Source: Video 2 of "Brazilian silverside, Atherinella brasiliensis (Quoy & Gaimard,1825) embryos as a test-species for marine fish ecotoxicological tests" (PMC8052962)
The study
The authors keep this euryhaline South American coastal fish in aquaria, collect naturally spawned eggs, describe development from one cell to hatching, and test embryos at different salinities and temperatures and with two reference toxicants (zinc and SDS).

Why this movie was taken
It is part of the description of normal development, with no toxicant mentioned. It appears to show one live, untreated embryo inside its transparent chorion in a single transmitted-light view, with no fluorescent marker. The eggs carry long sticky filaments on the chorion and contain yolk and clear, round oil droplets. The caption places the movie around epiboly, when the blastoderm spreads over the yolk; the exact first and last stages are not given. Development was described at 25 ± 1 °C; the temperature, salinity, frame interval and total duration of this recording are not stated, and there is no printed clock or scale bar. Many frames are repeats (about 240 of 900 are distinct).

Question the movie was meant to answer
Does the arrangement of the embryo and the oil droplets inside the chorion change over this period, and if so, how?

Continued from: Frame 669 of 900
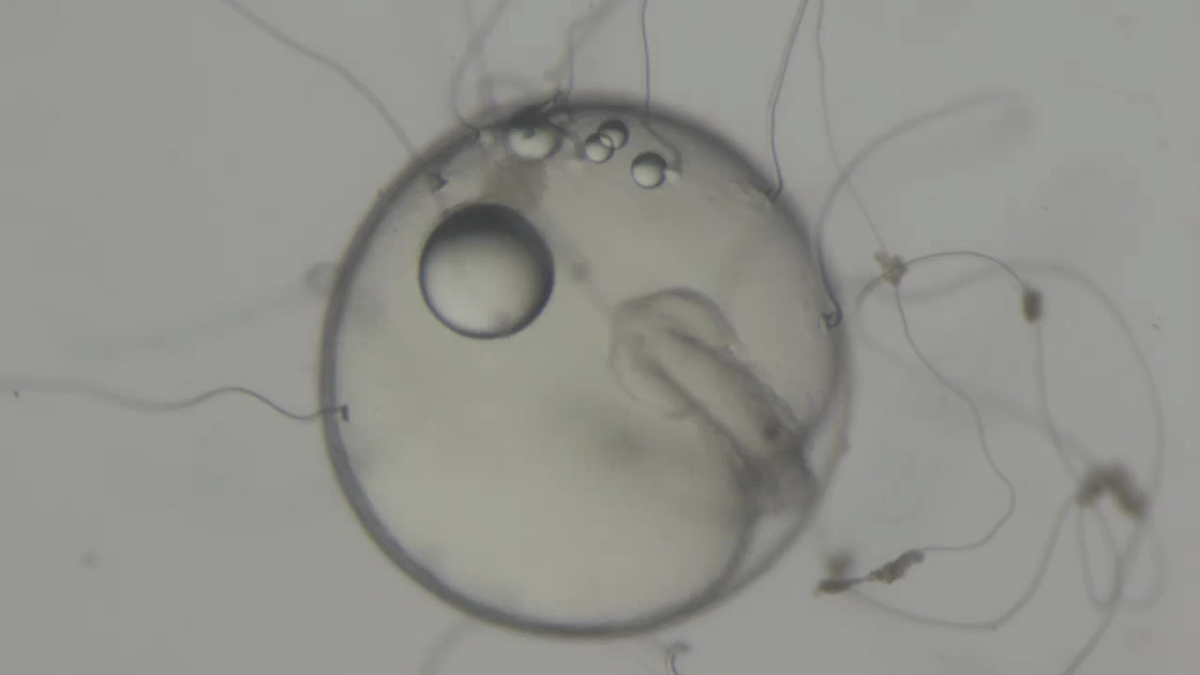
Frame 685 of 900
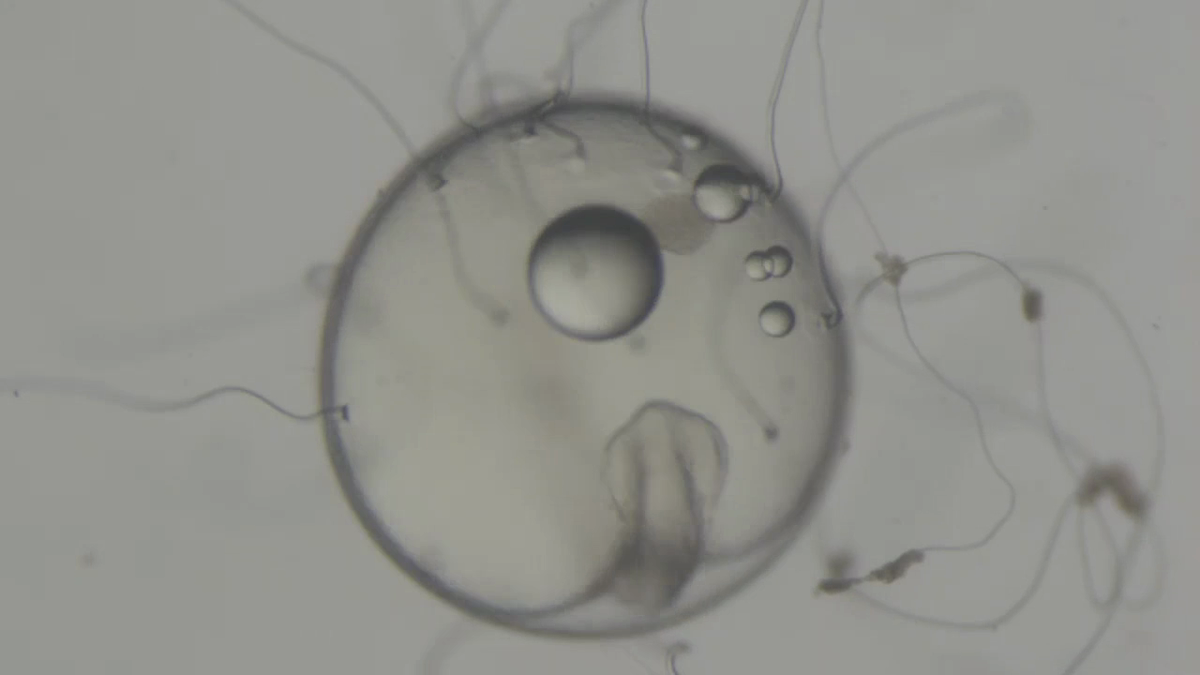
The embryo and yolk turn as nearly one body again, this time by about 50 degrees inside a chorion whose filament attachments stay fixed. The trunk, the dominant droplet, the smaller droplets and the brownish patch all swing through similar angles, so little of this shift is oil sliding through yolk.

Midway, the yolk surface briefly pulls away from the chorion, opening a broad perivitelline crescent ahead of the trunk that soon largely closes. The head and dominant droplet do not move away with it, which argues against simple displacement of the yolk. This is the best hint yet of surface contraction, though tilt could contribute. The indentation at the trunk travels with the body, so the body probably causes it.

The head recedes toward the rim, and two nearly symmetrical lobes now flank the midline, strengthening the optic-vesicle reading. No fusion is evident; touching small droplets stay separate. The patch now looks rounder, so a deep, defocused droplet is possible again.

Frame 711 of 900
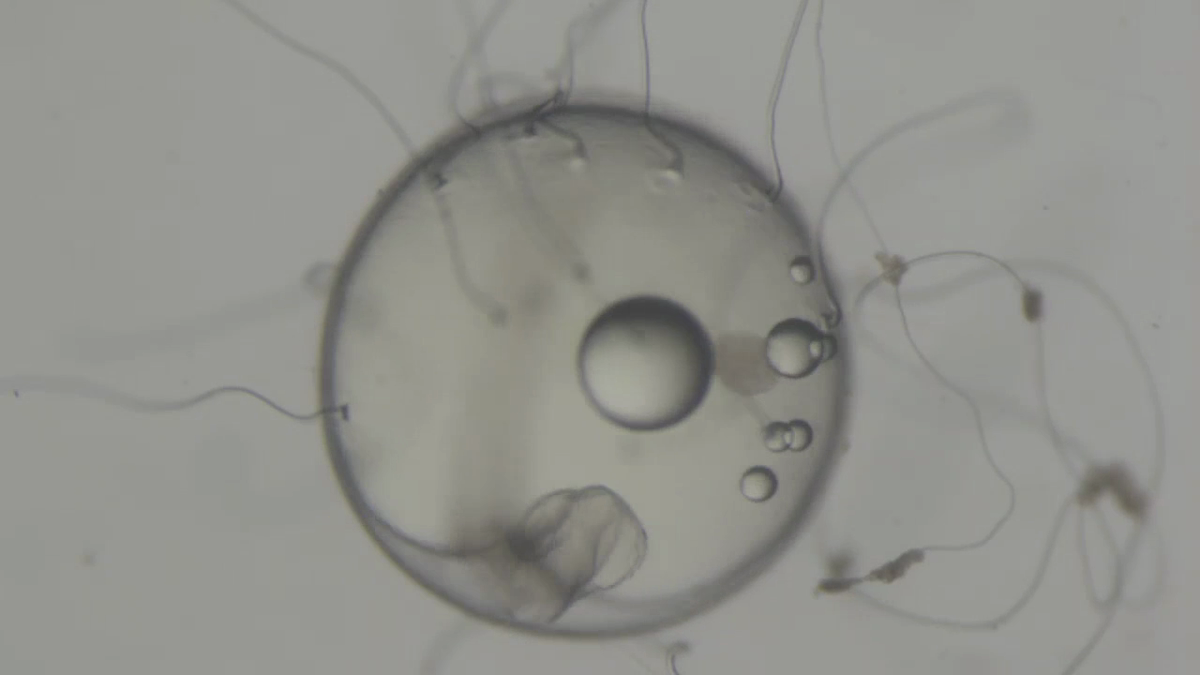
The embryo and yolk make another nearly rigid, stepwise turn inside the stationary chorion. They shift only modestly at first, then jump, and end about 40–45 degrees further round. The head and outlying droplets move through similar angles, while the dominant droplet also drifts somewhat nearer the centre, so tilt or slight sliding through yolk adds to the spin.

Just before the jump, the yolk surface opens a narrow gap from the chorion opposite the head; the gap is gone once the turn has quickened. This second brief withdrawal near a turning step strengthens the case for intermittent surface contraction, though a rolling, slightly non-spherical yolk could look the same.

The head also rolls from near-symmetrical dorsal to oblique, so one probable optic vesicle overlaps the midline. The trunk bends at a dark fold by the yolk rim and continues as a blurred band, probably on the far side. The brownish patch keeps its place among the droplets; because a spin carries all depths together, this does not reveal its identity. No droplets fuse.

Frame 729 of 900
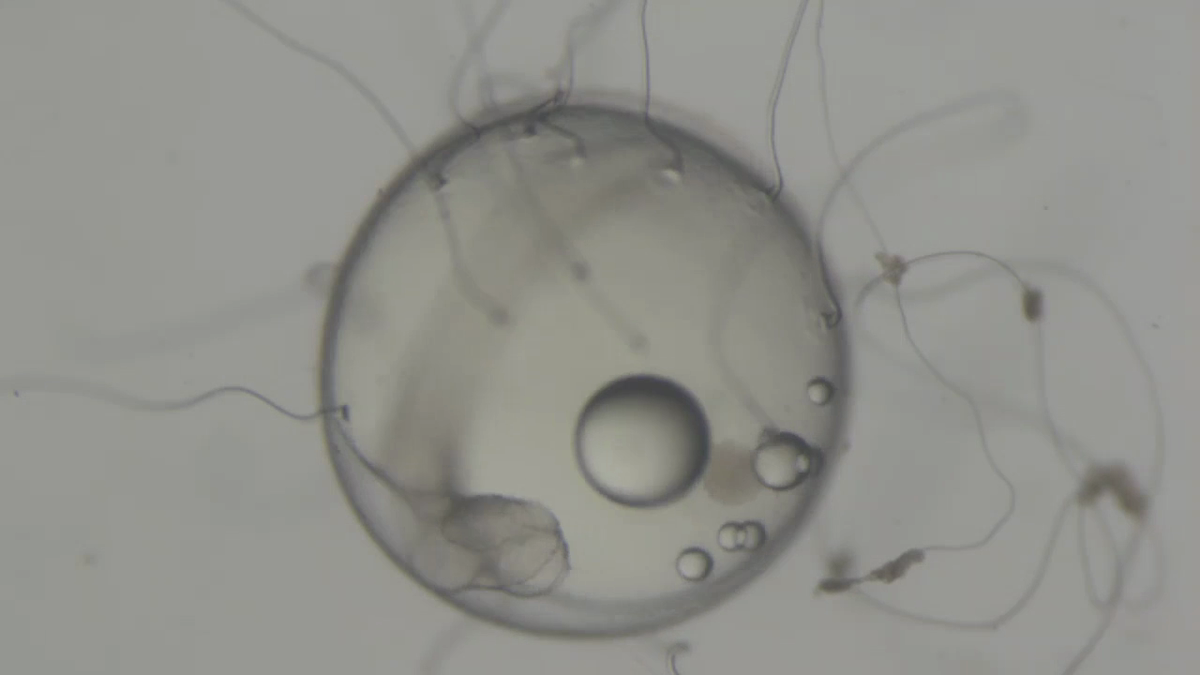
The embryo and yolk take another step round inside the fixed chorion, smaller than the last. They turn fastest in the first part of the interval, pause, then creep on. The outlying droplets swing about 30 degrees and the head slightly less. The dominant droplet travels further than that spin would carry it and moves away from the yolk's centre, so tilt, or oil sliding through yolk, is added to the turn.

During the quickest step the yolk surface again draws briefly away from the chorion on the side opposite the head, and the gap has closed by the time the turn pauses. The narrow perivitelline space below the head persists throughout. A third such withdrawal tied to a turning step supports surface contraction as part of the drive, but because this one coincides with the step instead of preceding it, passive shifting of a slightly non-spherical yolk remains possible.

The head rolls further toward profile: the dark fold at its base softens and its lobes overlap. The blurred trunk band now arcs from the head toward the opposite filament attachments, strengthening the view that a long axis wraps the yolk's far side. The yolk indentation still follows the head, as expected if the body makes it. No oil fuses.

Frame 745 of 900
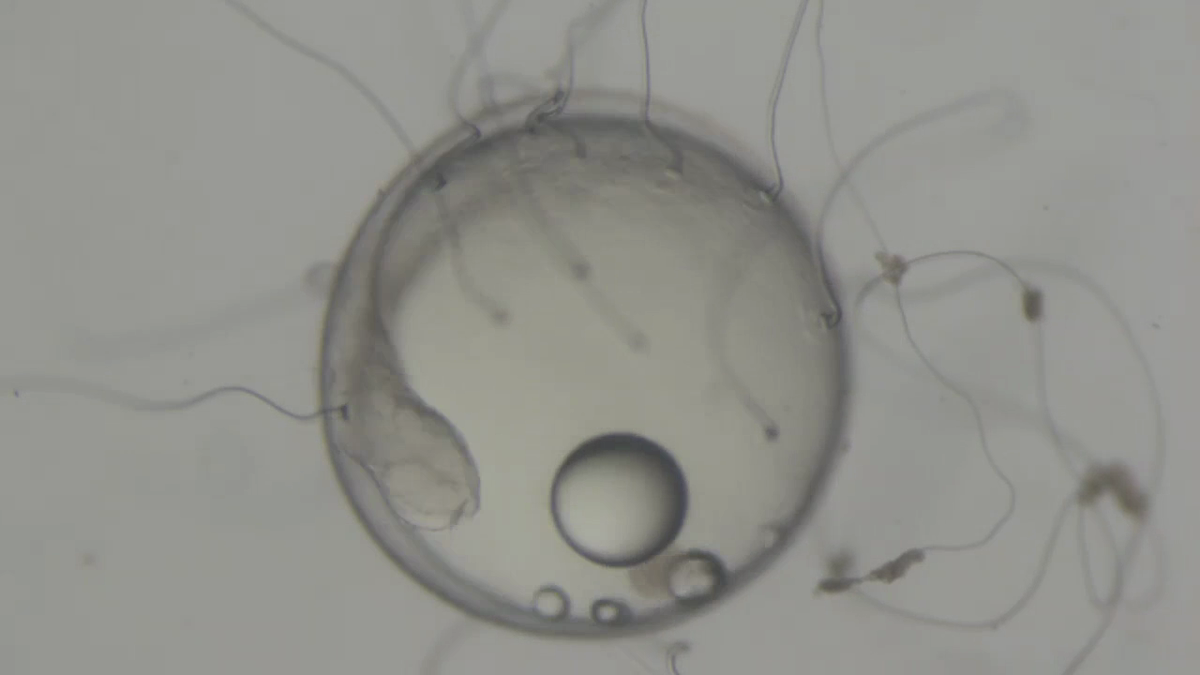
The embryo and yolk make another nearly rigid turn inside the fixed chorion. The head and outlying droplets swing about 35–40 degrees, bringing the head beside a lone filament attachment. The oil keeps advancing throughout, rather than stopping and starting, while the head moves most at the end. The dominant droplet turns less, roughly 25 degrees, and moves outward, so some tilt or sliding through yolk is again added.

The roll now carries the body into profile. The overlapping head lobes merge into one oval, and the trunk changes from a broad blur to a narrow band running from the head along the rim toward the clustered filament attachments. That continuity makes a single axis curving around the yolk much more secure.

A narrow gap opens near those attachments late in the turn, rather than before it, so it could follow from rolling as easily as from surface contraction. The paired small droplets now overlap; stacking is likely, and fusion cannot be claimed.

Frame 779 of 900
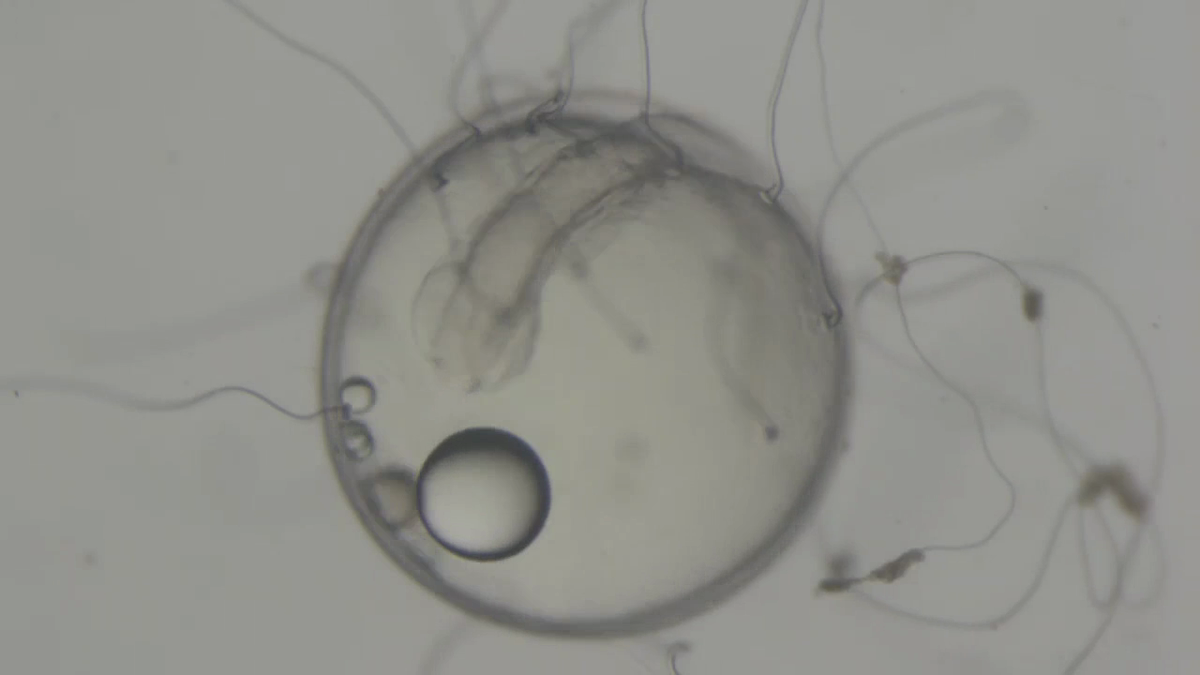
The embryo rolls its back toward the viewer again while it turns with its yolk inside the fixed chorion. The head first narrows further into profile, then broadens until two lobes flank a denser midline, probably optic vesicles beside the brain. It moves slowly off the rim and jumps furthest at the end. The trunk now crosses the near face of the yolk toward the opposite filaments, and a shadow on the far flank is probably its posterior continuation.

The head and dominant droplet swing about 50 degrees and the outlying droplets about 75, so tilt or oil sliding through yolk adds to the spin. Early on, the dominant droplet slips toward the rim as its neighbours blur, which favours tilt.

A dent and gap widen where the trunk crosses the yolk edge, so the body probably makes them, though surface contraction is not excluded. The brownish patch emerges from behind the dominant droplet overlapping a rimmed droplet, leaving its identity open. One small outlying droplet can no longer be traced; hiding is as likely as fusion.

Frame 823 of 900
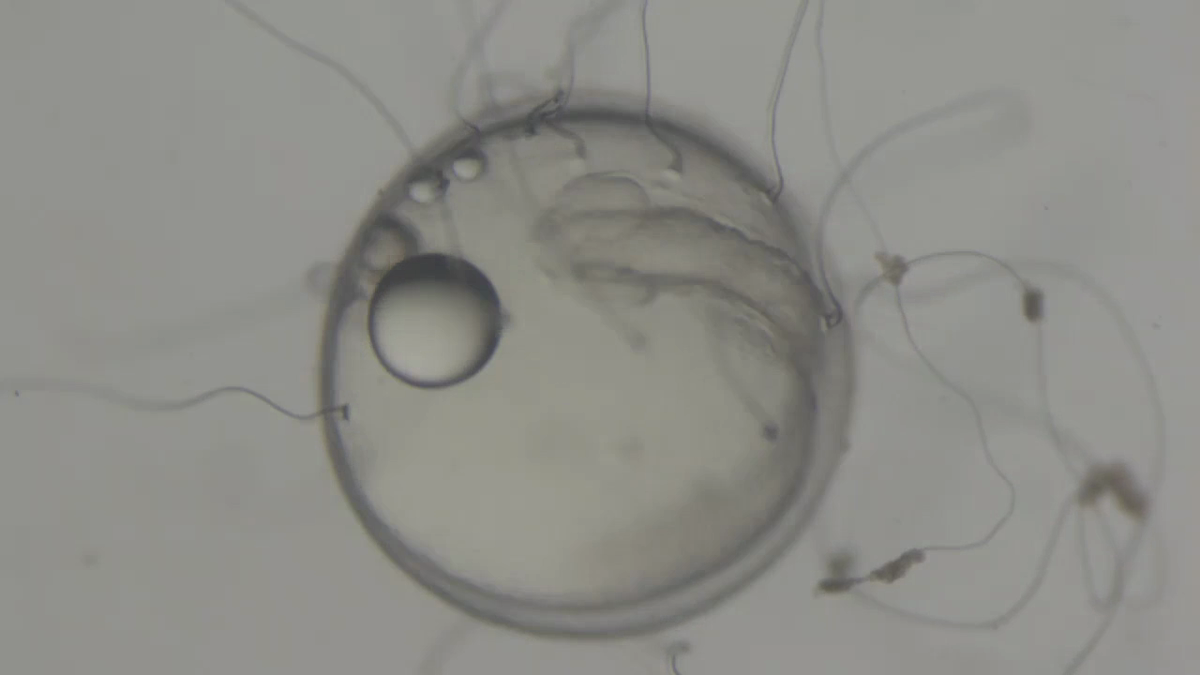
The embryo tips and then makes another nearly rigid, stepwise turn with its yolk inside the fixed chorion. At first the head foreshortens toward the rim while the dominant droplet slides inward. The movement then gathers pace, and head and oil finish some 60–70 degrees further round, with the trunk now crossing the rim beside another filament attachment. This close match leaves little need for oil to slide through yolk.

As the back rolls into view, two rounded lobes bulge on either side of a dense midline, strengthening the reading of optic vesicles flanking the brain. The far-side shadow swings in the same sense, as a posterior trunk should.

The yolk-edge dent travels with the trunk. As the turn gathers pace, a perivitelline gap opens on the side away from the head, nearly closes, then opens again at the end. The link between brief yolk withdrawal and turning steps therefore holds, but shifting or rolling of an uneven body would also do this, so the motor remains unresolved.

The tilt exposes a small droplet trailing along the rim, probably the one I lost, so it was hidden. In contrast, the overlapping pair of small droplets probably fuses: two outlines become one slightly larger droplet of about their combined volume. The patch separates from the rimmed droplet beside it, so they are distinct objects.

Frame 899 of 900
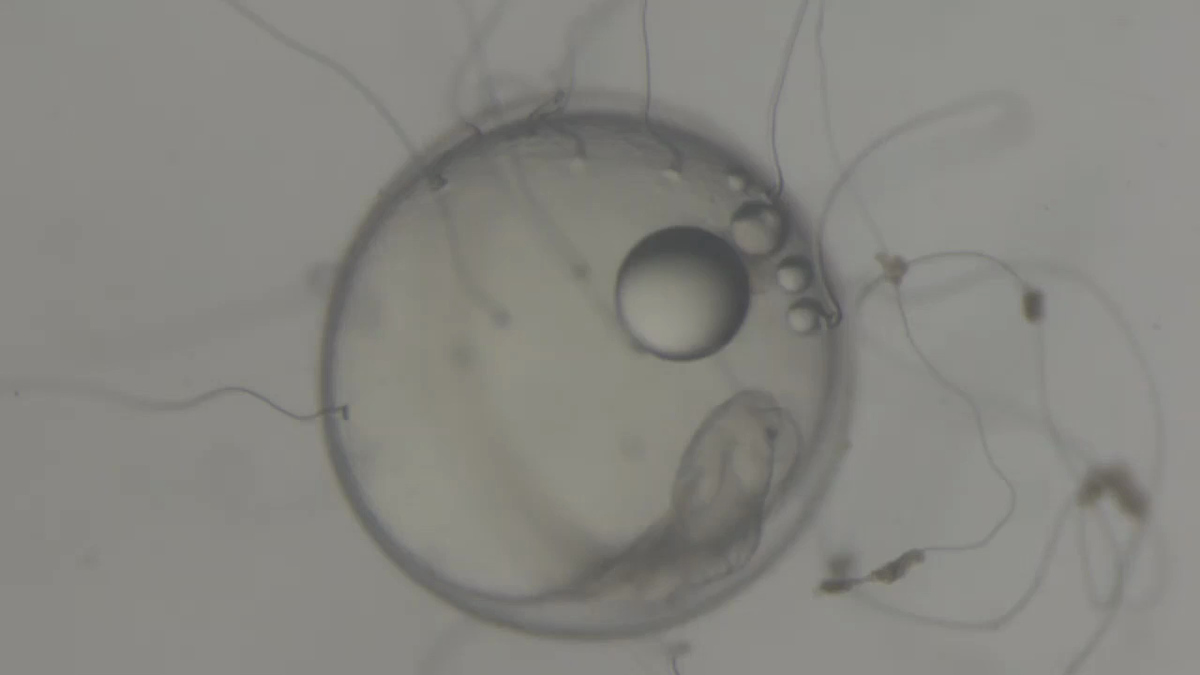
The embryo makes the largest near-rigid turn of these late intervals inside its fixed chorion. Head, trunk and outlying droplets swing about 100 degrees, with the dominant droplet turning slightly more and moving inward, so mild tilt or sliding adds to the spin. Rotation is uneven and slows towards the end.

The back rolls fully into view midway, as a straight body crossing the yolk, before the head broadens into a tapered oval with paired lobes, probably optic vesicles beside the brain. The trunk bends over the rim, and the blurred band beyond it sweeps round in step, so it is very probably posterior trunk. No somites or twitching are resolved.

The yolk dent again travels with the body. During the fastest steps the yolk edge also draws back ahead of the trunk, and briefly along the opposite flank, as in earlier steps. That repeats the association with turning, but the motor remains unproven. The two small rim droplets stay separate, and the tiny droplet reappears behind them, so it had only been hidden.

Overall, the arrangement does change: local oil movement gives way to repeated turning of embryo and yolk together, with droplets coalescing along the way.

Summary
The embryo draws on one large yolk cell with oil droplets, inside a chorion that stays fixed by its filaments. Times are frame numbers, as the interval is unknown.

At frame 1 the blastoderm is a cap at the animal pole, beside one dominant droplet, about a dozen small ones and a lone vegetal droplet. By frames 231–347 its margin passes the equator and nears the vegetal pole, while oil shifts separately through the yolk. In zebrafish, a contractile actomyosin band in the yolk syncytial layer pulls the blastoderm margin this way [PMC12912265]. A folded head end appears at the animal pole by frame 347, and the vegetal rim is gone by about frame 399.

As epiboly closes, turning begins: between about frames 409 and 541 the head swings roughly 145 degrees. The turn stops and reverses near frame 560. From 579 to 899 embryo and yolk turn the opposite way by about 1.7 revolutions, rolling between profile and dorsal views with probable optic vesicles. Droplets coalesce between frames 347 and 463, around 655, and probably around 811. Brief withdrawals of the yolk edge accompany several turning steps, but no motor is identified.

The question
Yes, the arrangement changes; the movie answers whether clearly, and how only partly. An animal-pole cap becomes an elongated embryo, and about 13 droplets become about 8 by frame 463 and 6 by frame 899. The dominant droplet gains roughly 45% in estimated volume. Frames 463, 625, 729 and 899 show the head at different places along a chorion whose filament attachments have not moved, so the embryo turns inside it. The oil shifts within the yolk as well, especially before frame 463 and around frame 579, but later mostly travels with the embryo. Images are repeated evenly, about four file frames each, so repeats do not create the longer pauses and jumps. One view cannot fully separate spin, tilt and sliding, and the movie gives neither the motor nor the real speed.

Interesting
1. The turning reverses once, then keeps one direction through about 1.7 revolutions. Settling under gravity fits this poorly. Short-lived gaps between yolk and chorion near turning steps at frames 677, 699, 719, 801–805 and 857–861 make surface contraction a better candidate, though shifting of an uneven body could open them too. Confidence is high for direction and low for cause. Faster side-and-top imaging, calcium reporters and actomyosin or gap-junction inhibitors would test it.

2. Coalescence is sporadic: many contacts last a long time without fusing, and then a pair merges within one recorded image, as at frames 653–655 in a turning jump. Turning may press droplets together, but one coincidence does not show this. Confidence is good for the earlier fusions and for frame 655, moderate for 811 and low for cause. Track droplets in three dimensions with a lipid dye, and compare embryos held still with turning ones.

3. A brownish patch sits beside the oil at frame 1, before an axis is recognisable, and later travels with it. At frames 699–721 it is a rimless disc while neighbouring droplets are sharp. It is therefore more likely a yolk inclusion than embryonic tissue or an ordinary oil droplet. Confidence is low on identity. Focus through it in several embryos, then section and stain for lipid.

